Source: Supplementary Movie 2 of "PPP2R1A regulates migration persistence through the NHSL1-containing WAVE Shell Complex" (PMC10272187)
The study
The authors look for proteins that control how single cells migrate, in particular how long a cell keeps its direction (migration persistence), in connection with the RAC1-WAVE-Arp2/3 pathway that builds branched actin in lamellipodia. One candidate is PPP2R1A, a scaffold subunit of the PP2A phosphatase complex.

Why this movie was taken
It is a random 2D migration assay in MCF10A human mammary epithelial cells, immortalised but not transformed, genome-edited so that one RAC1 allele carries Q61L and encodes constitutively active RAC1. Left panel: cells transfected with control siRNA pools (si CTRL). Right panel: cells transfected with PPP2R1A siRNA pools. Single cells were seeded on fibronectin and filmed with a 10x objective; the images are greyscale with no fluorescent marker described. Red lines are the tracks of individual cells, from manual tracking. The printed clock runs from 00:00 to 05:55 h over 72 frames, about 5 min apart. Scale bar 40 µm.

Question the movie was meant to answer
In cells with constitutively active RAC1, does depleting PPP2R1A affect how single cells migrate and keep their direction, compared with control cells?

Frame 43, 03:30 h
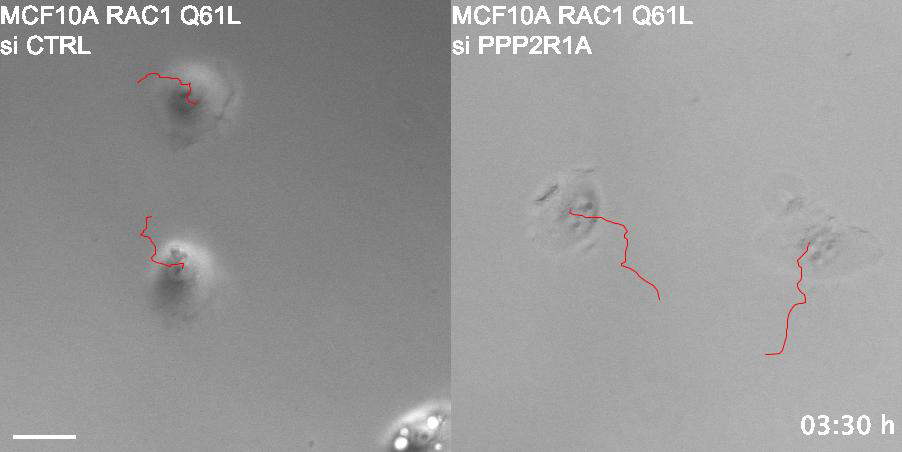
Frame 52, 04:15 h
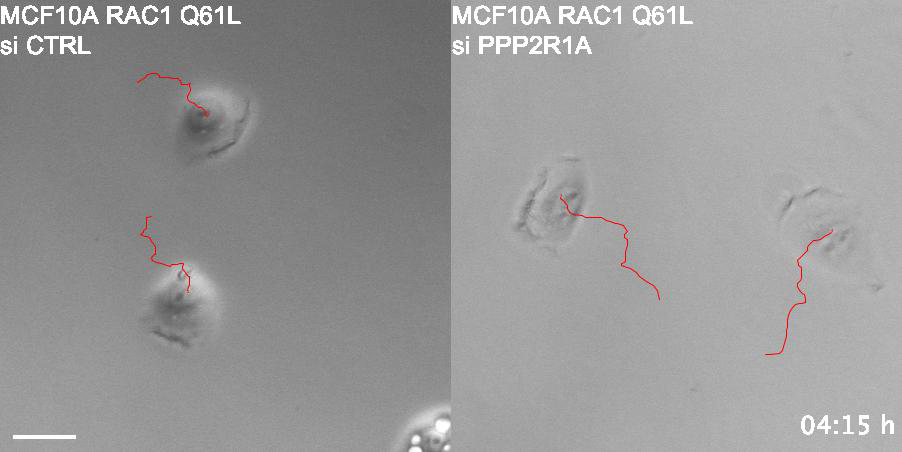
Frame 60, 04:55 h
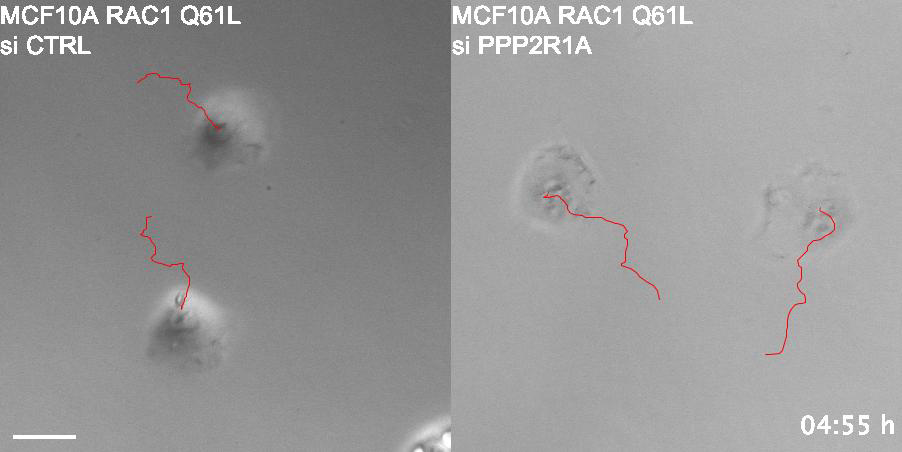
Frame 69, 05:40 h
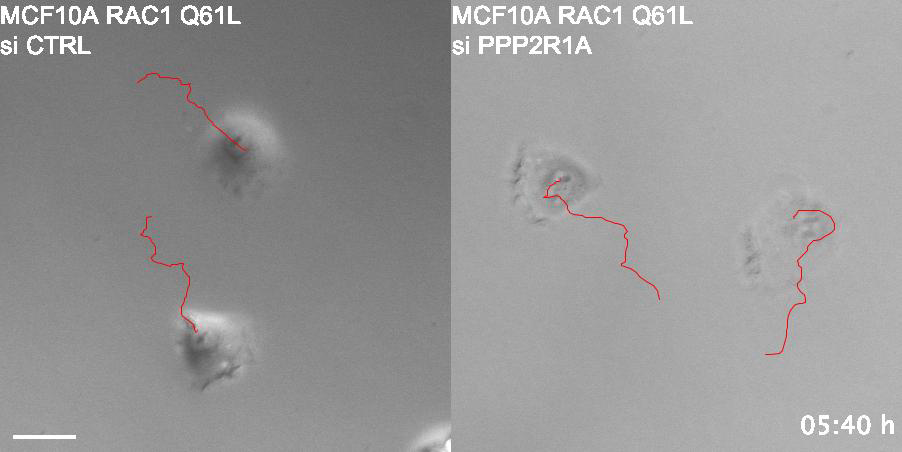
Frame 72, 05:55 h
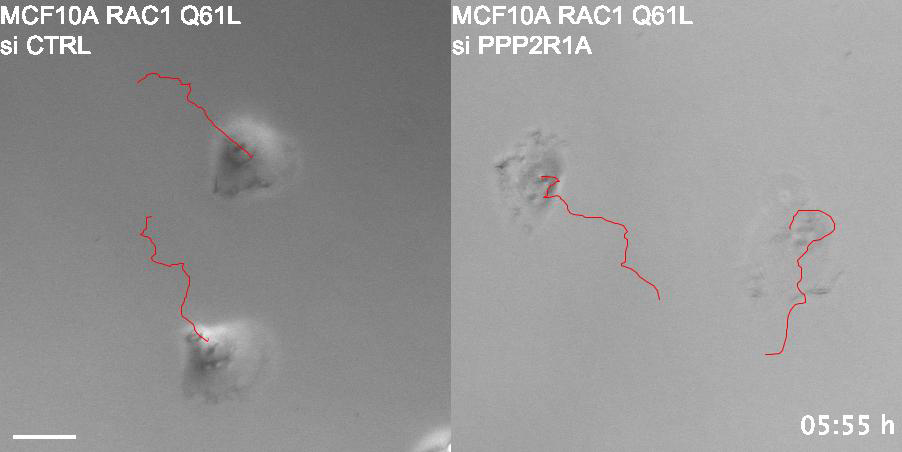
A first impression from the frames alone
The protrusive front travels around the cell margin in one rotational sense, and the nucleus follows as a smooth hook. Seen: at 04:10-04:20 the ruffled arc sits on the upper-left flank. It lies on the left flank by 04:50-05:00, on the lower left by 05:10-05:40, and reaches the lower margin in two patches by 05:55. The track bends the same way, from up-right through left, as a smooth curve and not as scattered kinks. Inference: this front is not simply lost and rebuilt at random. It may move sideways, with new branched-actin protrusion starting next to the old patch while the other end dies. PPP2R1A loss could then weaken the anchoring of the front and leave its self-amplification intact. Net displacement over path length would call this cell non-persistent although its turning is highly ordered. The left depleted cell earlier shifted its ruffles in both senses, so a fixed handedness is not supported.

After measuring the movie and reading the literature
Ruffling front shifts stepwise around one turning cell
In one of two PPP2R1A-depleted cells, once, the ruffling front moved from the top to the lower left over about 100 minutes while the cell made a U-turn; it moved in jumps between patches, and the movie cannot tie this to the loss of PPP2R1A.

The tests that would decide the mechanism cannot be run on this movie: there is no actin or WAVE marker, frames are 5 minutes apart, and only two cells per condition are tracked. What follows is one episode in 1 of 2 depleted RAC1 Q61L cells.

The shift is there. At 03:55 the ruffles are on the cell's right. By 04:10 a new patch has appeared at the upper left while ruffles persist on the right. The dominant ruffle angle then goes from about 115 degrees, through about 155 and 200, to 278 in the last frame, a net counter-clockwise drift of about 160 degrees in 100 minutes. A second segmentation gives a steady positive slope. The field does not drift.

It is not a clean rotation. The angle moves in plateaus and jumps, separate patches often coexist, and the dominant one steps back between frames 67 and 70. The first reader named separate patches around the margin as refuting; this is partly met, though frames 52-66 are orderly and mostly advance to a neighbouring sector.

The nucleus makes a real U-turn, but the smooth hook is partly drawn: the clicked point sits up to about 10 um off the measured nucleus, and the drawn path is 48 um against 34 um.

Is it special to depletion? The evidence is mixed. Against specificity, the other depleted cell shows no matching sweep, and Movie 1 si CTRL cells, with wild-type RAC1, turn one way through 260 and 165 degrees, looping with the broad lamella turning as they go. Wide turns are also visible by eye in control cells of Movies 9, 3 and 12. On the other side, among the four Q61L tracks this cell has the largest arc (220 degrees) and the highest signed-turn correlation. The upper Q61L control reaches only 63 degrees and keeps its front on one side; the lower control's 170 degrees comes from a truncated track and is insecure. Two cells against two cannot settle it.

The source paper weakens the mechanism. In this line, depletion does not significantly reduce persistence (Fig. 1d, P = 0.15), speed is slightly higher (Supplementary Fig. 2b), and the authors call PPP2R1A dispensable for persistence when RAC1 is always on. Persistence is not signed turning, so this argues against a weakened front anchor without excluding it.

I did not find the moving front described in the paper. The nearest known result I opened is travelling protrusion waves in strongly adhering keratocytes; MCF-10A cells are known to have prolonged re-orientation phases. My inference (about 75%) is ordinary gradual reorientation; a slow lateral wave remains possible.

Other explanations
1. Lateral protrusion wave along the edge (about 18%). For: net drift about 160 deg in 100 min, mostly neighbour-to-neighbour. Against: separate patches and a backward step; much slower than the 100-400 s oscillation periods of keratocyte protrusion waves. Needed test: sub-minute imaging with a WAVE or Arp2/3 marker; cannot be run here.

2. PPP2R1A loss loosens anchoring of the front (about 5%). For: the cell is depleted; it has the largest arc and highest signed-turn correlation of four Q61L cells. Against: 1 of 2 depleted cells only, the other showing no matching sweep in 51-72 (-2.1 deg/frame, p 0.07); in this background depletion does not significantly change persistence (Fig. 1d, P = 0.15, n = 18); controls with wild-type RAC1 also make such turns. A persistence statistic would not by itself exclude an effect on signed turning. Needed test: signed-turn autocorrelation in many cells of both conditions.

3. Manual-tracking artefact: contributes to the smooth hook (offset up to 10.6 um), does not explain the ruffle shift or the nuclear turn.

4. Stage drift: excluded.

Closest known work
NEAREST: PMC3086868 (opened, passages): keratocytes at high adhesion show travelling waves of protrusion along the leading edge, periods 100-400 s. Same: the protruding site moves sideways along the edge. Differs: fish cells, periodic, far faster, adhesion-driven. Left as new: only one slow, non-periodic episode in one RAC1 Q61L mammary cell, accompanied by a U-turn.

PMC2835765 (opened, passages): MCF-10A random migration alternates directional and re-orientation phases; direction change is non-instantaneous. Same: cell line, prolonged turn. Differs: nucleus tracks only.

PMC8478917 (opened, passages): NHSL1 reduces lamellipodium stability and persistence. Same pathway; the passages read do not describe a moving front.

PMC10272187 (source, opened): same movie; persistence and speed only.

PMC3206032 and PMC3305346: abstracts only; ventral actin waves, and curvature waves in Dictyostelium.

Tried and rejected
Track extraction by newly red pixels jumped about and was discarded. Geodesic following truncates the lower control track (path 50 um), so its 170 deg arc and 0.53 correlation are insecure; in my first draft I leaned on that arc and have withdrawn it as a match. Kymographs contaminated by nuclear halo in controls and by the red track are not used. The automatic mask of a check is still biased towards the nucleus in early frames, so its early reversals are weak evidence. Upper Q61L control by eye in frames 44-72: front stays right to lower right, no matching sweep, which goes against calling the episode usual in Q61L controls. Movie 1 depleted cells give arcs of 296 and -207 deg but are small and jitter in place, so they are not counted either way. Movie 1 arcs come from cell centroids, not nuclei. Movies 3, 9, 12 were judged by eye. No tool calls remained for further tests.

